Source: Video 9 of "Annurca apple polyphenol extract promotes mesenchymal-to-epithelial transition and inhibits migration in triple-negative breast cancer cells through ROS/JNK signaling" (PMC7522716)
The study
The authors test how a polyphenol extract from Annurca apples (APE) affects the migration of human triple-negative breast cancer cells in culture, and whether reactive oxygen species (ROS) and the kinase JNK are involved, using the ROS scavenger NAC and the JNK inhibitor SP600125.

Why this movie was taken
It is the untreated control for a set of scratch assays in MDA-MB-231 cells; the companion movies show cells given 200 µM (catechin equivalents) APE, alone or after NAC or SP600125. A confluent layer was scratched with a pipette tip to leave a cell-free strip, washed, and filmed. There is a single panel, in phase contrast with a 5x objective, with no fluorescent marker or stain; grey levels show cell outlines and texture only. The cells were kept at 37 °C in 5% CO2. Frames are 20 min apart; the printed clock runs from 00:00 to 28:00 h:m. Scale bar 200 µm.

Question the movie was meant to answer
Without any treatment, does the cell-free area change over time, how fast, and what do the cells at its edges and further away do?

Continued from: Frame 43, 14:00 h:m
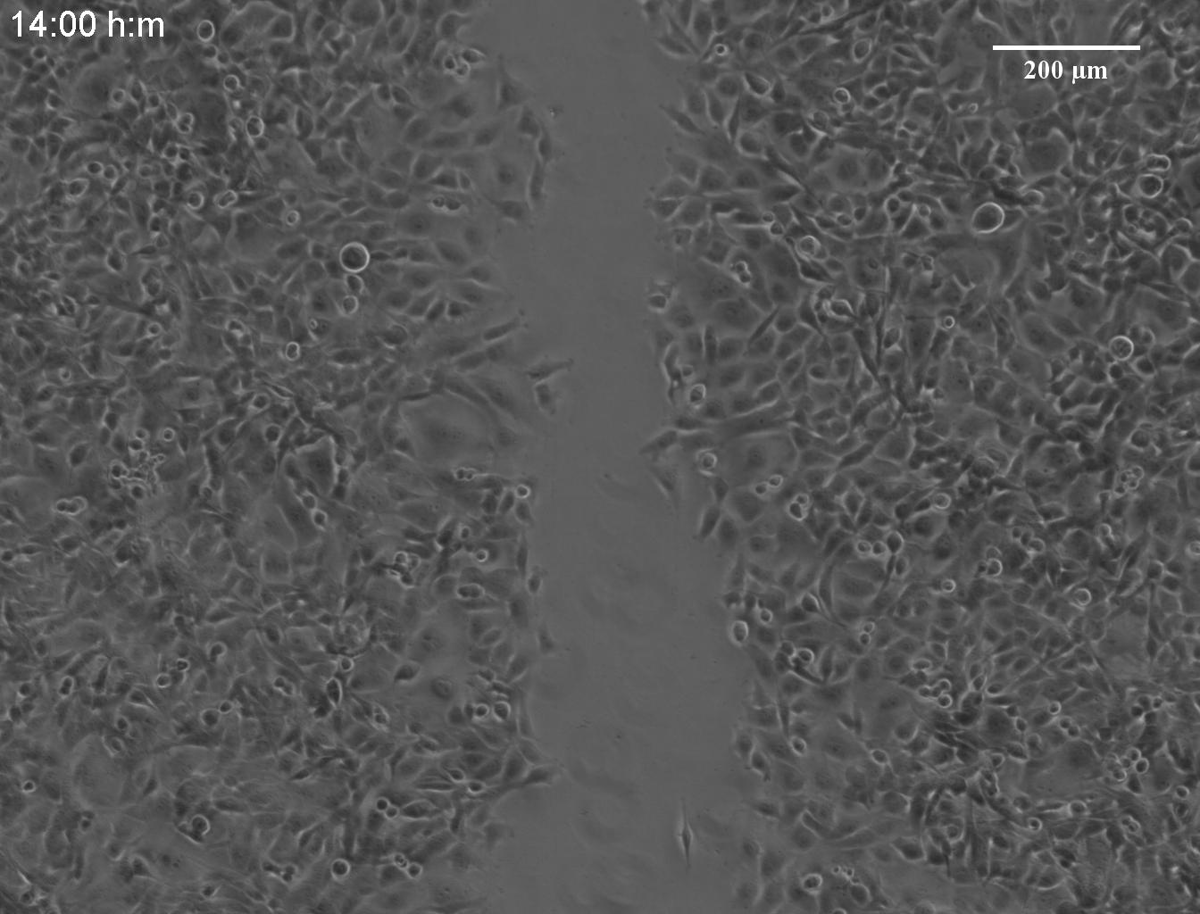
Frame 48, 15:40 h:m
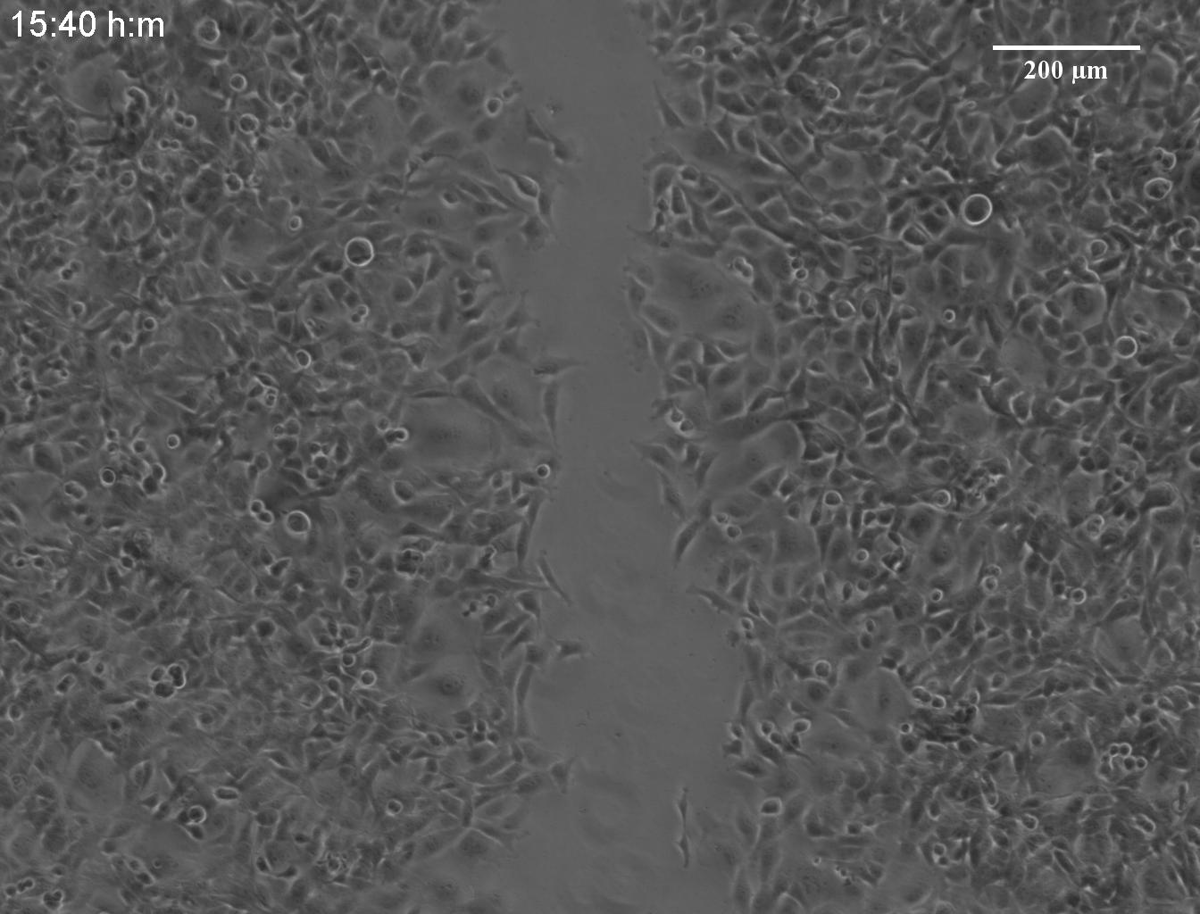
The fronts keep crawling together, and proliferation is now clearly adding cells inside the wound itself. The isolated spindle cell, which had shuttled along the wound for hours, rounds up by 14:40, is a close pair by 15:00 and by 15:40 has become two thin bipolar cells lying end to end. This is almost certainly mitosis, so the cell was viable, motile and cycling; its failure to cross the gap probably reflected a lack of directional cues.

Closure remains uneven: roughly 30–60 µm is lost across the upper and middle gap, leaving about 100–165 µm. Lower down, new spindle-shaped leaders project from both margins, narrowing it locally to about 170 µm, while other stretches lose little and stay around 250 µm. One small leader there looks separated from its margin, supporting loose individual migration.

Deep in the layer, a cell rounds by 14:40, is a pair by 15:00 and respreads soon after. The giant spheres, one behind each front, still do not cleave, which by contrast favours mitotic arrest or dying.

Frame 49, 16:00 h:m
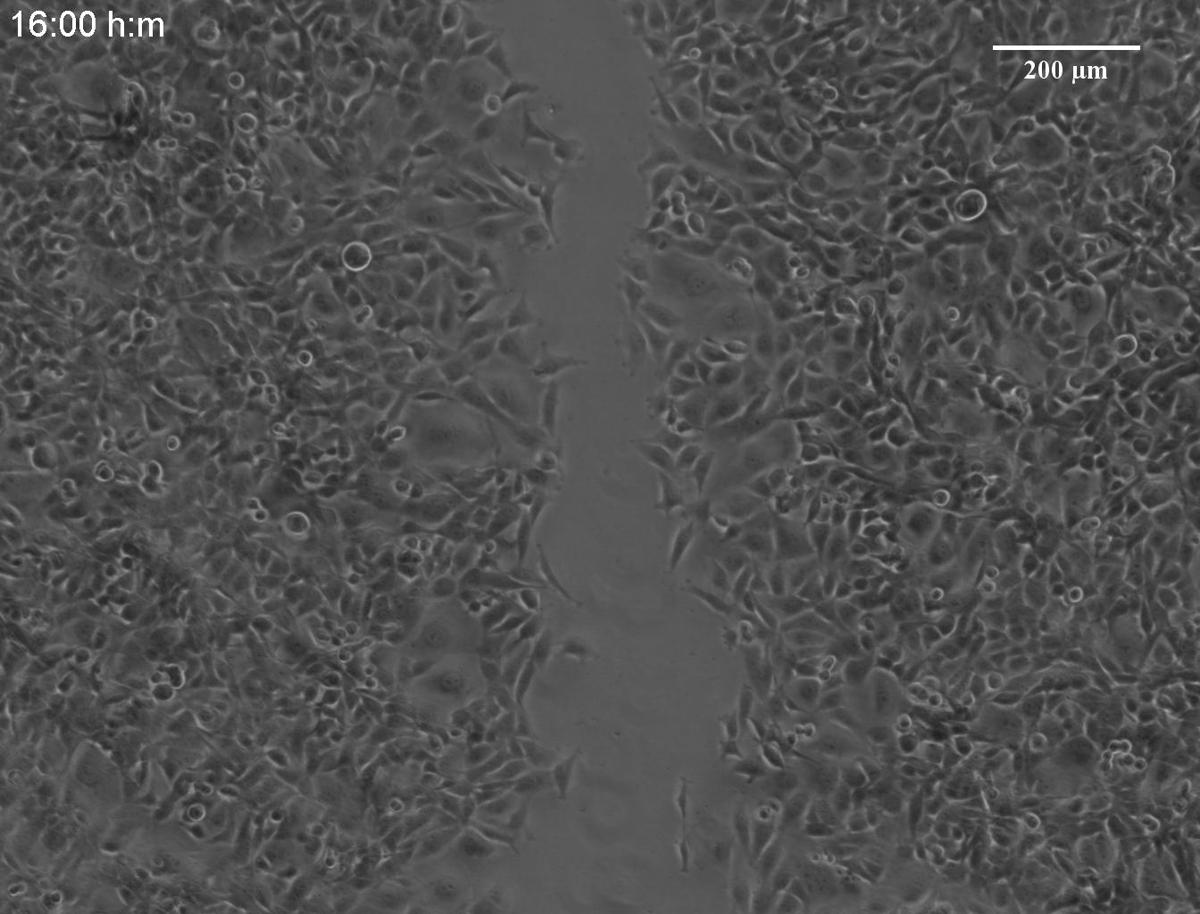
The migrating fronts gain only about 5–10 µm of gap in these 20 minutes, which is what ordinary crawling at about 12 µm/h per side would give, so the cells have neither paused nor sped up. Upper leaders on the front with the projecting cluster stretch slightly farther into the wound, while the thin lower leaders on both margins hold nearly the same positions. The two daughters of the isolated spindle cell remain end to end, slim and extended, without yet migrating apart.

Proliferation probably continues in the layer. Behind the opposite front, one bright rounded cell seems replaced by a closely apposed pair, consistent with cytokinesis. The giant sphere on that side becomes slightly oval, but has no cleavage furrow; this could be late anaphase-like elongation or simple deformation, so arrest or dying still stands. The sphere behind the other front stays round. A slight focus change sharpens the dense layer and exaggerates apparent rearrangement there.

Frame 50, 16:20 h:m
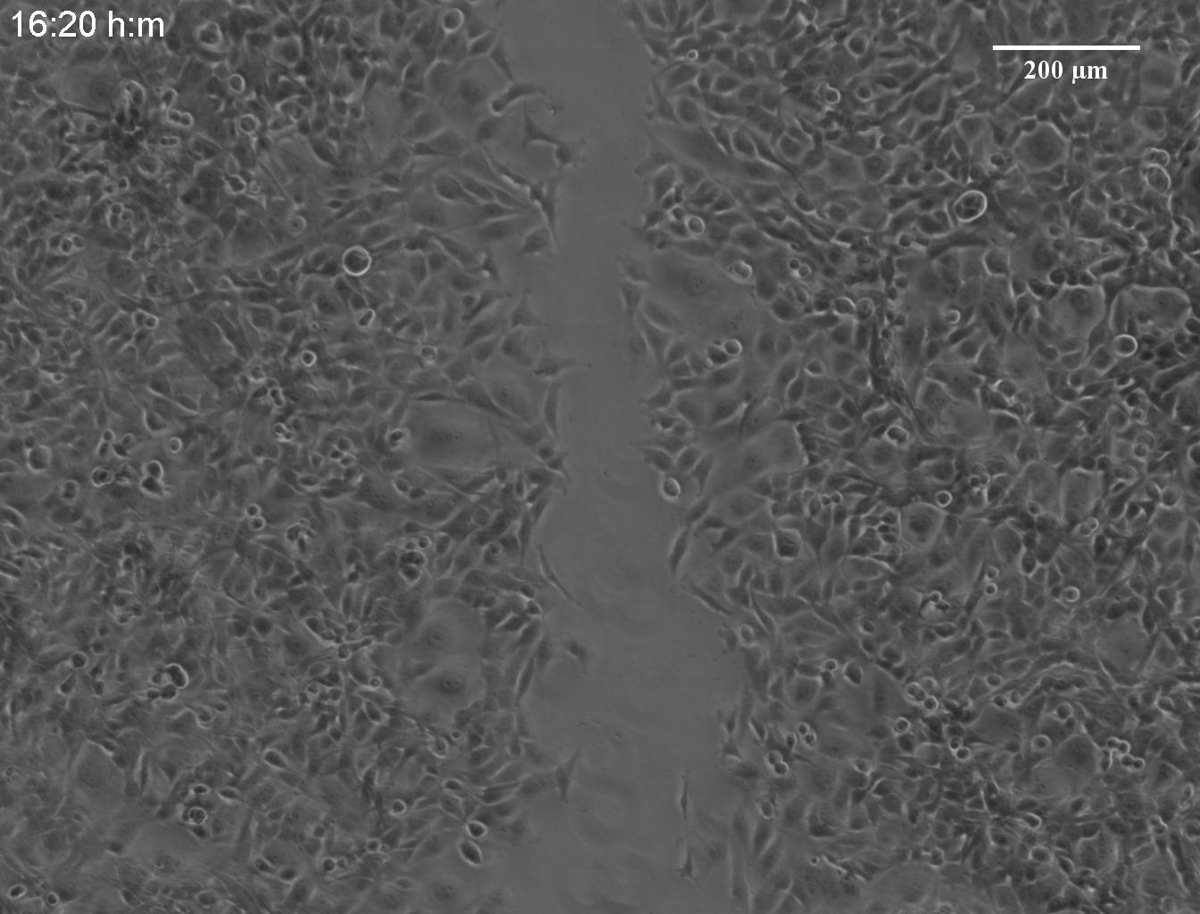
Migration continues at its ordinary pace, the gap losing about 6–17 µm, while individual cells at the front visibly switch state.

On the front with the giant oval sphere behind it, an elongated leader rounds up into a refractile sphere and loses its protrusion, probably entering mitosis by dismantling adhesions, though detachment is possible. A small rounded cell at the opposite margin appears to respread, and the apparently separated leader lower down draws in its pointed process, so individual cells switch between protruding and pausing.

The isolated daughters lose most of the thin link between them, and the lower one fans out and shifts about 15 µm away, suggesting that they are separating and resuming independent motility. Behind the front with the rounded leader, tight rounded pairs appear where less rounded cells had been, consistent with cytokinesis; slight focus differences make deeper pairs harder to trace. Both giant spheres still do not cleave, and the oval one shows no furrow, making late anaphase less likely.

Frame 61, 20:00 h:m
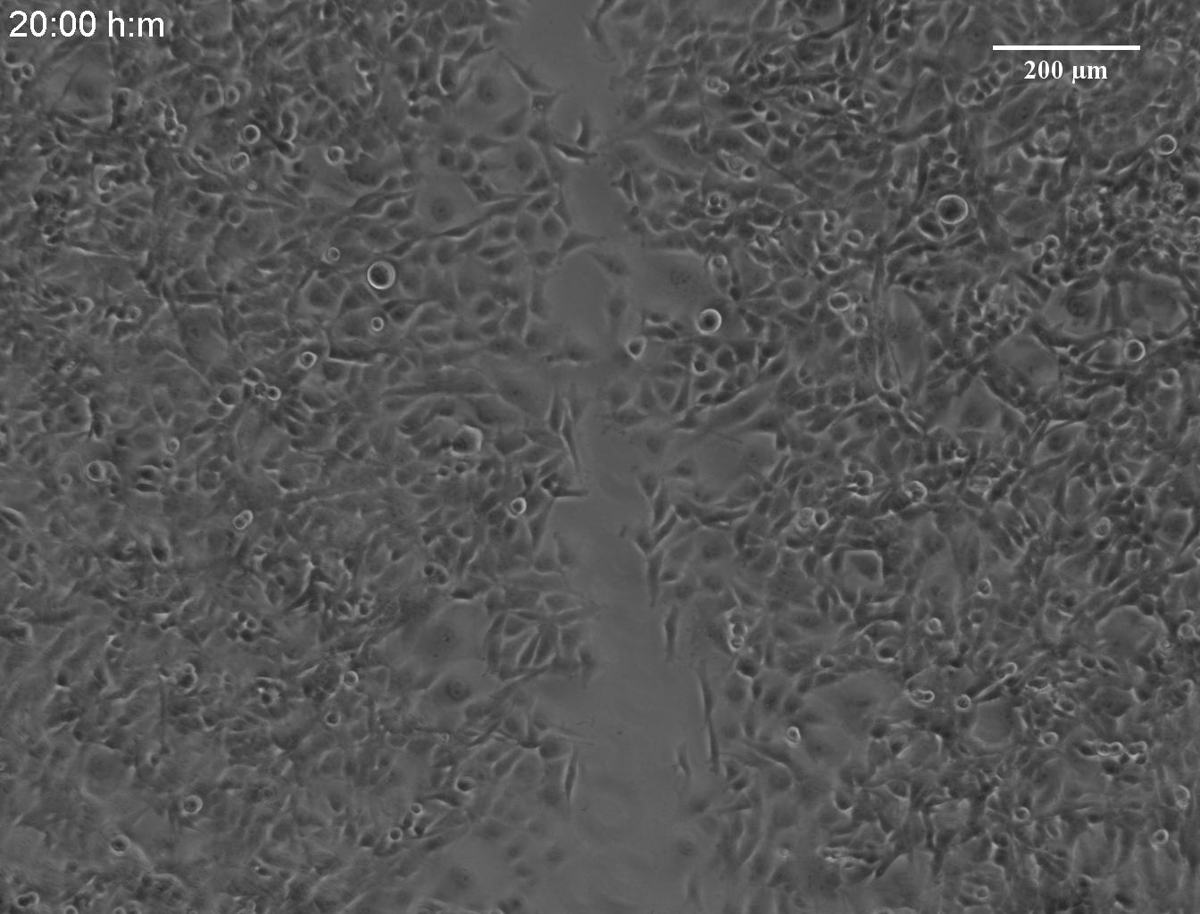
The two fronts now begin to meet, so the wound is changing from an open strip into a chain of smaller gaps. In the upper half, leaders from opposite margins touch or nearly touch at two or three places, leaving pockets up to about 90 µm wide; thin lamellae could make contact earlier than phase contrast shows. The lower part catches up, its mean width falling from about 220 to 130–165 µm, or roughly 10–12 µm/h per side. This matches the early pace, so crawling has not tired after 20 h. The leaders there are slender spindles, and a fan of elongated cells follows the left margin forward and overtakes the small separated leader. The advancing right margin is reaching the isolated daughters' area, so the layer is incorporating them.

Division is frequent at the fronts: the leader that had rounded on the right is a pair by 17:00, a second right leader by 17:40, and two left-front cells by 17:20 and 19:00, with daughters respreading.

Both giant spheres remain uncleaved; the right one is round again, which argues against anaphase. A flat cell region near the right front contracts at 17:20 into a new large sphere that persists over two hours, suggesting delayed mitosis or dying. Late on, the giant flat cell behind the left front contracts to a bright-edged, smaller shape, perhaps rounding for division.

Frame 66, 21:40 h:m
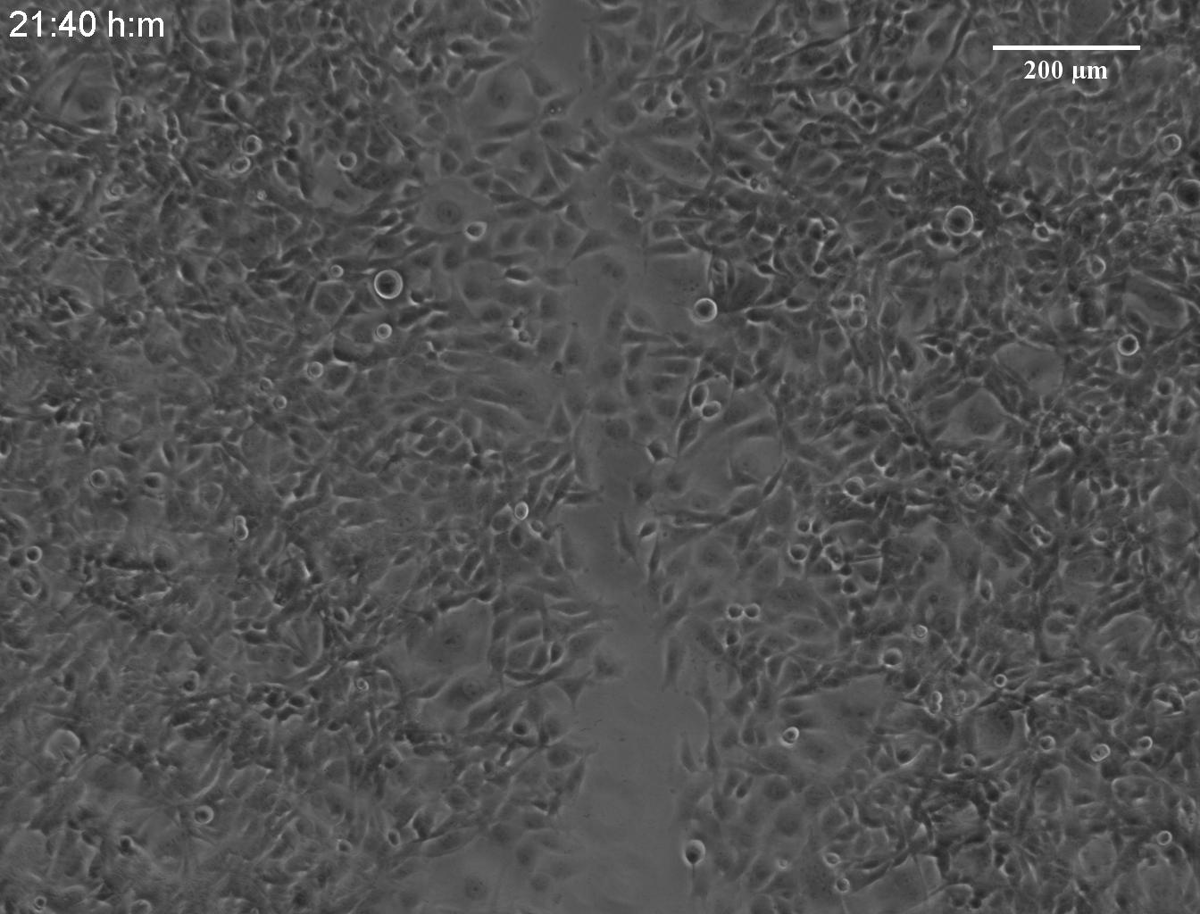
Opposing sheets are now merging: across much of the upper half and down to mid-height, cells from the two margins meet and interleave, and the pockets shrink to narrow clear patches. Cells in these zones look broader and less spindle-shaped, probably because contact on all sides curbs directional protrusion. Below the junction, the gap falls locally from about 100 to 55–60 µm, but at the wider lower end it changes much less (roughly 130–160 µm remain). There the long spindle leaders of the right front shorten and a broad, thin lamella spans the margin, so protrusion does not always give net advance.

Division continues near the gap: two rounded pairs behind the right front probably represent cytokinesis, and a leader low on that front has rounded up while keeping a trailing process. The contracted giant cell behind the left front rounds by 20:20, becomes lobed by 20:40 and then disappears as a sphere, leaving several small, dark, angular bodies in its place; multipolar cleavage or fragmentation could explain this. The two giant spheres, the sphere near the right front and a smaller one deeper in that layer, rounded since 11:00, all remain uncleaved, strengthening the case for arrest or dying.

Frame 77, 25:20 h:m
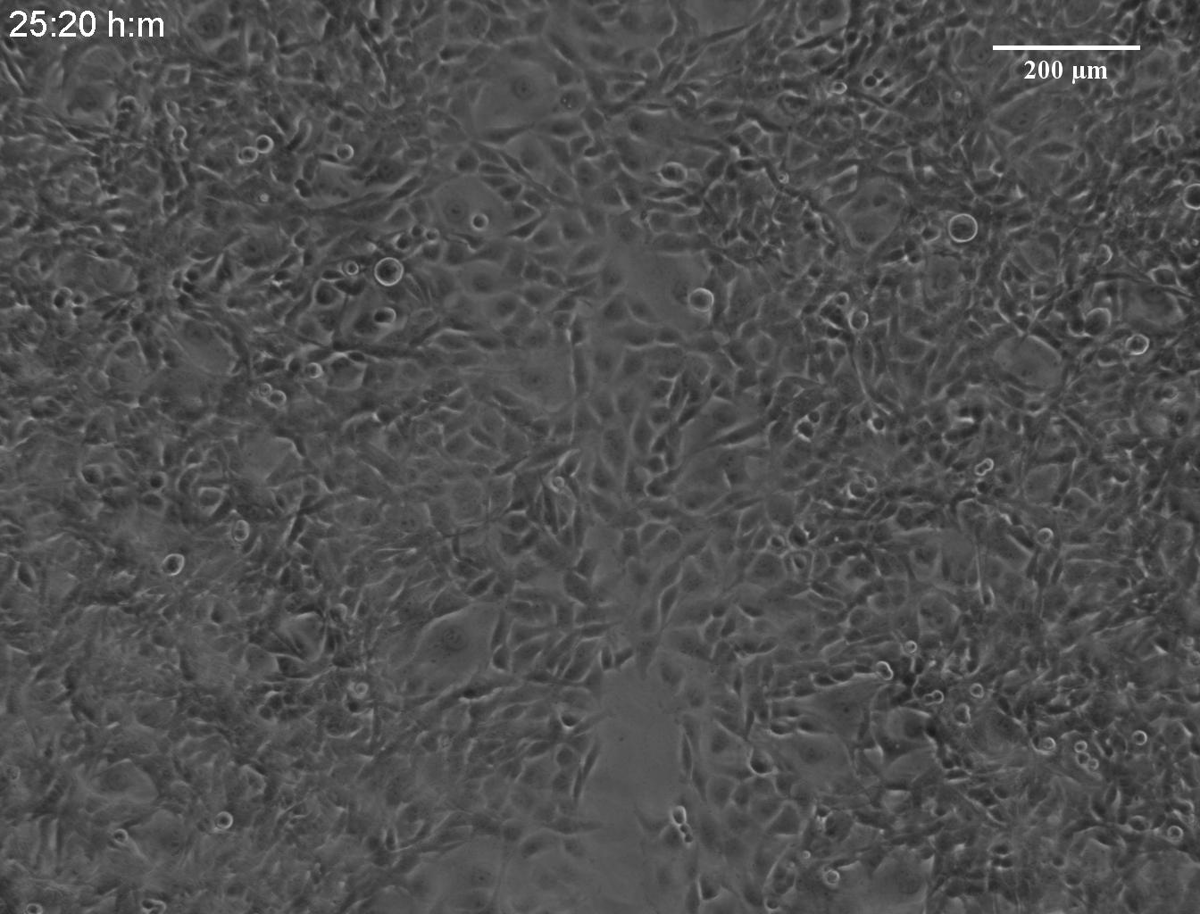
The two sheets have now joined along roughly the upper three-quarters of the wound, and invasion of free substrate is giving way to rearrangement within a continuous but thin layer. Former pockets and the clear patch at the top are occupied by broad, interleaved cells, still visibly sparser than the flanking layer, so crowding there remains low. The remaining gap closes mainly like a zipper: the junction moves down along the wound while opposing processes narrow it farther down, and its clear area roughly halves. Between those places it is still about 95–120 µm wide, its sides approaching at only about 2–7 µm/h each, slower than before. Leaders lying parallel to the edge may partly explain this.

Division still supplies cells at the front: the rounded leader low on the right is a pair by 22:20 and has respread by 23:00, a second pair appears near the junction by 24:00 and loses its rounded form by 25:20, and another cell rounds on the right front by 24:40 and looks paired by 25:20.

Deep in the right layer, one of two giant flat cells contracts between 23:20 and 24:00 and is no longer recognisable as a flat cell, with rounding or death both possible. The four persistent spheres still do not cleave.

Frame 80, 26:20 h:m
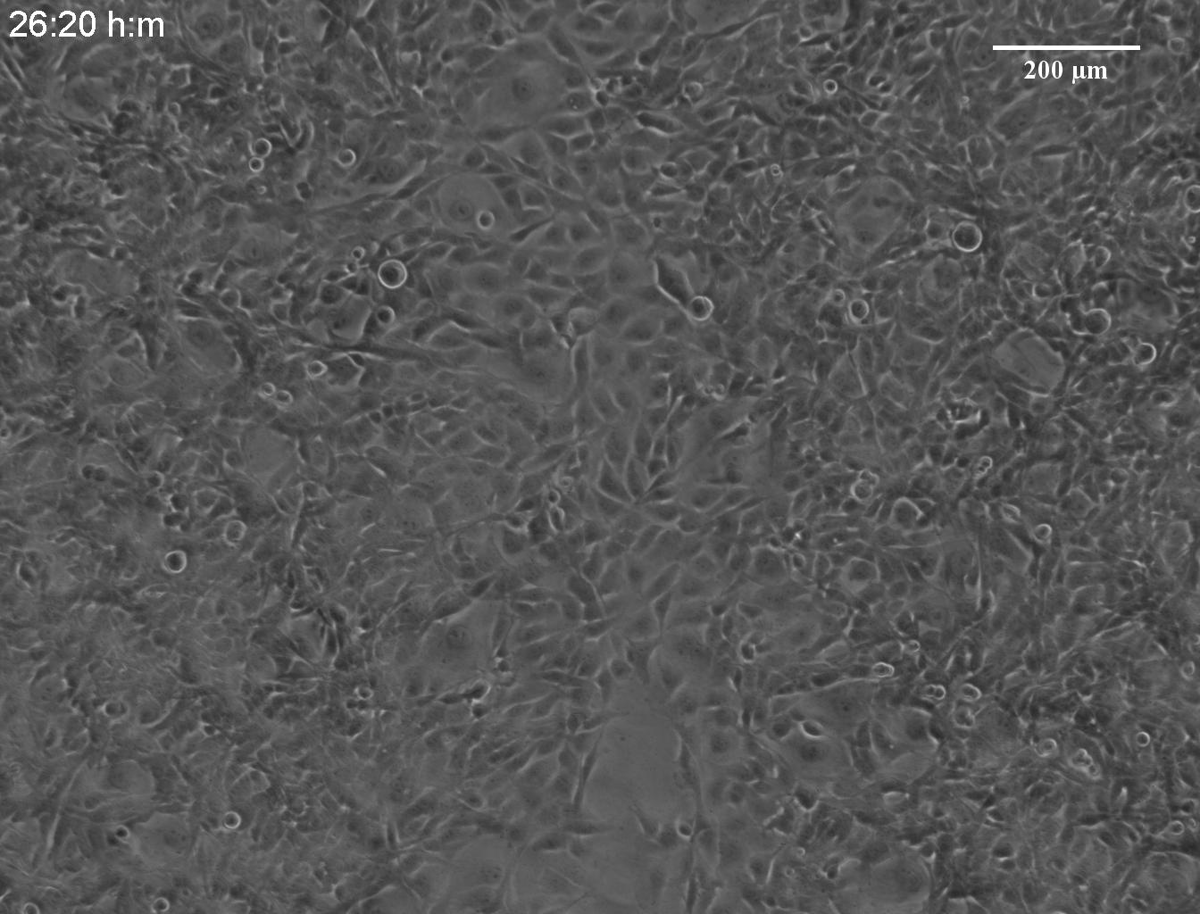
The cells are now mostly consolidating the joined layer, while the open lower end closes slowly. The sides of the main gap hardly move, leaving it about 95–125 µm wide, but its upper tip narrows as broad cells spread into it. Opposing processes lower down still leave roughly 50 µm between them. The edges beside the gap lie parallel to it, so weak inward protrusion still best explains the slowing, though an hour is a short interval.

Proliferation continues in the seam: a cell there rounds by 26:00 and looks lobed or paired by 26:20, and a second probably does the same nearby. Of the rounded pair on the lower right front, one daughter remains compact while the other has apparently respread.

Two large cells change abruptly. Beside the sphere near the seam, a flat cell contracts between 26:00 and 26:20 into a bright-edged wedge pressed against the sphere, by rounding or detaching. Deep in the right layer, a contracted cell breaks into irregular blebs, favouring death. The four persistent spheres remain uncleaved.

